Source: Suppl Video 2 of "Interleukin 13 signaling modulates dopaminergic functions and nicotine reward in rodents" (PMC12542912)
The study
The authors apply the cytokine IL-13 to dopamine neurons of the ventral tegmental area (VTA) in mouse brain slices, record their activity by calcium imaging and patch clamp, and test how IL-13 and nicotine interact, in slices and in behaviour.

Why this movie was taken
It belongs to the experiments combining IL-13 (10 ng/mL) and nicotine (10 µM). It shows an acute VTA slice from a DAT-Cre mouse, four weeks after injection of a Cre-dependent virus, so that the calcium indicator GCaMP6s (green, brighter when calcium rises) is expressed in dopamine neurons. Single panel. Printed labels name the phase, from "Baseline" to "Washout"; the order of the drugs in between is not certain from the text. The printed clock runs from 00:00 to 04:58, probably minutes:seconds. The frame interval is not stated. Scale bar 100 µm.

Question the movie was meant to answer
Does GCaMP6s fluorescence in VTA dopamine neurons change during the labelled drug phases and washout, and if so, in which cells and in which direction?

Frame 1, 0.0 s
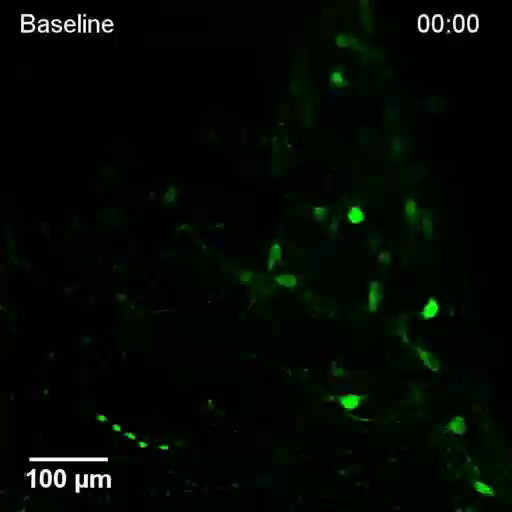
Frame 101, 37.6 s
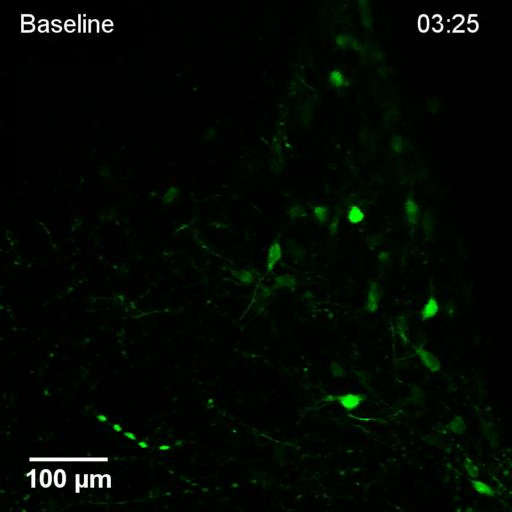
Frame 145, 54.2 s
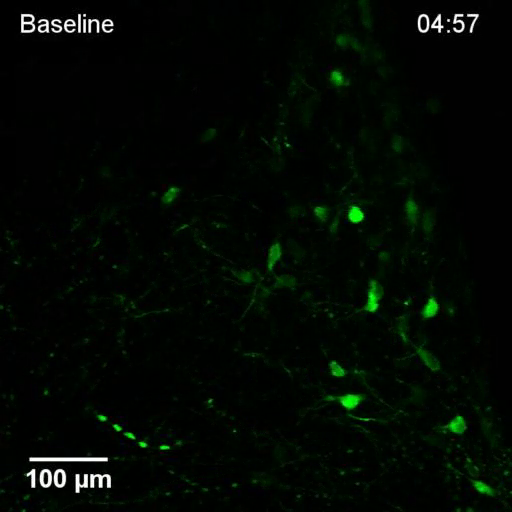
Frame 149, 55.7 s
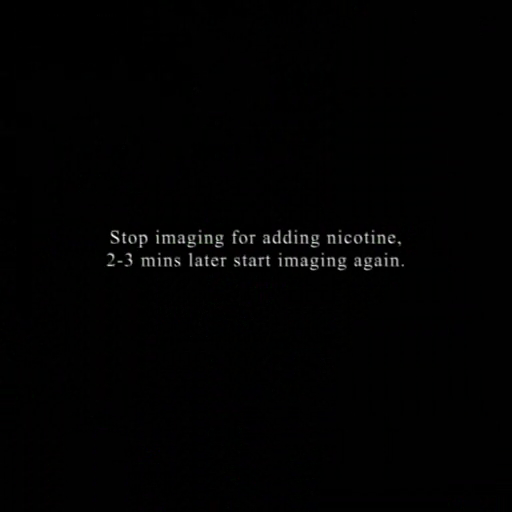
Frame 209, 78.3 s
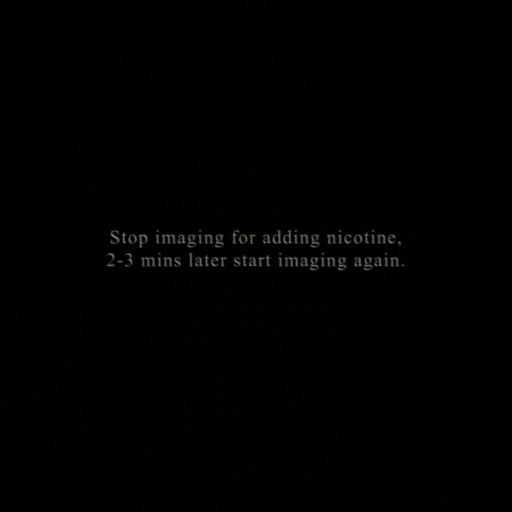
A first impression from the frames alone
A distant pair of dopamine neurons is co-active at baseline and in IL-13, much less so in nicotine. The frame measurements in the notes show these two somata rising together at baseline and again in IL-13 (correlation 0.87 in each), while closer cells keep their own timing. The link is far weaker in nicotine. Spike coupling occurs in a minority of VTA pairs in other slice work, but pairing on a scale of tens of seconds suggests a slower shared cause, such as a common afferent, a neuromodulator or glial signalling. I infer that nicotine either overrides the shared drive or hides it under near-saturated plateaus. Return of the pairing in IL-13 suggests the link itself survived.

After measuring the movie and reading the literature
Two distant dopamine neurons flare together, less in nicotine
In one pair of cell bodies 0.2 mm apart in one mouse brain slice, all 7 calcium rises of one were joined by the other before drugs and all 4 after IL-13 was added, but only 2 of 10 in nicotine; what links them, and whether nicotine caused the change, is untested.

Two dopamine cell bodies 207 µm apart in one slice behave as a pair. One is the round soma at the lower right; the other a dim soma over an elongated cell. Of the round cell's calcium onsets, the dim cell joined 7 of 7 in baseline, 2 of 10 in nicotine (chance 1.7), 4 of 4 in IL-13 and 4 of 6 in washout. After background subtraction and detrending, the correlations are 0.87, 0.09, 0.87 and 0.47; shifted copies never exceeded 0.41. The first reader's numbers are therefore right.

The evidence has limits that come first. This is one pair, chosen after looking, with one block per phase. Against all distant pairs, only IL-13 passes family-wise (p 0.010, rank 1 of 736); baseline (0.457), washout (0.340) and nicotine (0.970) do not. The other movie gave 3 of 1,419 persistent pairs, possibly points on neurites, and has no nicotine. Blockers, paired recordings, a z-stack and a time control are absent.

Several artefacts are excluded. Raw correlations mislead because the field runs down in the drug blocks, but the pair survives frame differencing (0.61, 0.33, 0.62, 0.44) and removal of the overlapping cell. Drift is at most 0.2 px and there is no optical ghost. A different dim soma, measured first by mistake, showed no repeatable link.

The nicotine interpretation is half right. Slow co-variation falls below what the baseline gain predicts (0.09 against about 0.47). Detector saturation does not hide it: no saturated pixels in the dim cell, 2% in the round one. But the link may not be lost. Differenced correlation and the event-triggered rise (p=0.031) suggest a remnant, the gain test does not reach significance (p=0.082), and its interval overlaps baseline. The round cell's events are also smaller in nicotine (28 against 83). Washout is weaker too, so the change need not be specific to nicotine.

The cause is untested. Shared input, neuromodulator, glia or coupling remain inferences, and the dim body could still belong to the round cell's arbor, since a distant neurite also follows it. IL-13 was apparently added to nicotine (Supp Fig 3C), so recovery may be a fading nicotine response.

The paper plots only mean intensity for this imaging. The nearest result, PMC6603227, found 42 of 368 VTA pairs coupled in rat slices on the spike scale, lowered by high potassium. What is left as new is the slow time scale and the nicotine phase, in one pair.

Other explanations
1) U is a thick process or out-of-focus part of P's arbor: about 0.2. For: a distant neurite (x253,y355) follows P at 0.81, near-zero lag. Against: U looks like a rounded soma, and misses 8 of 10 P onsets in nicotine and has unmatched onsets (2/9, 2/4, 1/5, 1/5). The needed z-stack does not exist.
2) Chance selection among many pairs: about 0.15. For: family-wise p 0.457 baseline, 0.340 washout, and the pair was picked after looking. Against: family-wise p 0.010, rank 1/736 in IL-13.
3) Run-down, bleaching, motion: <0.03 for the detrended pair; does explain high raw correlations.
4) Optical ghost: <0.03.
For the nicotine change, separately: detector saturation about 0.05; masking by smaller P events (rise 28 vs 83) and independent U fluctuation about 0.35; time in the session or slice run-down about 0.3, since washout is also weaker.

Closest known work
Nearest, opened: PMC6603227, microelectrode arrays in rat VTA slices. 42 of 368 pairs (11%; abstract says 386) coupled at the cells' firing rhythm; high potassium lowered coupling while firing rose, glutamate did not. Same: a minority of VTA pairs coupled in slice, and an excitatory manipulation lowers it. Left as new: a tens-of-seconds calcium time scale, mouse, and the nicotine/IL-13 phases, in one pair.
PMC5933921 (opened): slow synchronous oscillations of gap-junction-coupled hypothalamic dopamine neurons in rat; mouse cells asynchronous and uncoupled. Differs in nucleus; a caution against assuming gap junctions in mouse.
PMC8177503 (passages opened): GCaMP and spikes in VTA slices; no pair-synchrony passage found.
Abstract only: PMC6428564, drifting baselines give spurious correlations; PMC7040182, mouse VTA slice as weakly coupled oscillators.
Searches on nicotine and VTA synchrony returned no title on nicotine lowering slow pair co-activity; the search covers open titles and abstracts only.

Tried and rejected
Wrong dim soma (x336,y368, 171 µm): baseline link rests on 2 events (2/2, p=0.10) and differenced r was -0.24 nicotine, 0.02 IL-13, -0.30 washout. Population burst: at most 6 co-rising cells, equal to the shuffled 95% limit. Ghost, drift, saturation, overlap from the lower cell and background tested and rejected. A check failed (image type). Early codec frames 1 and 3 excluded. Only alternate file frames exist (~4.1 s), so sub-sample lag and order cannot be read.

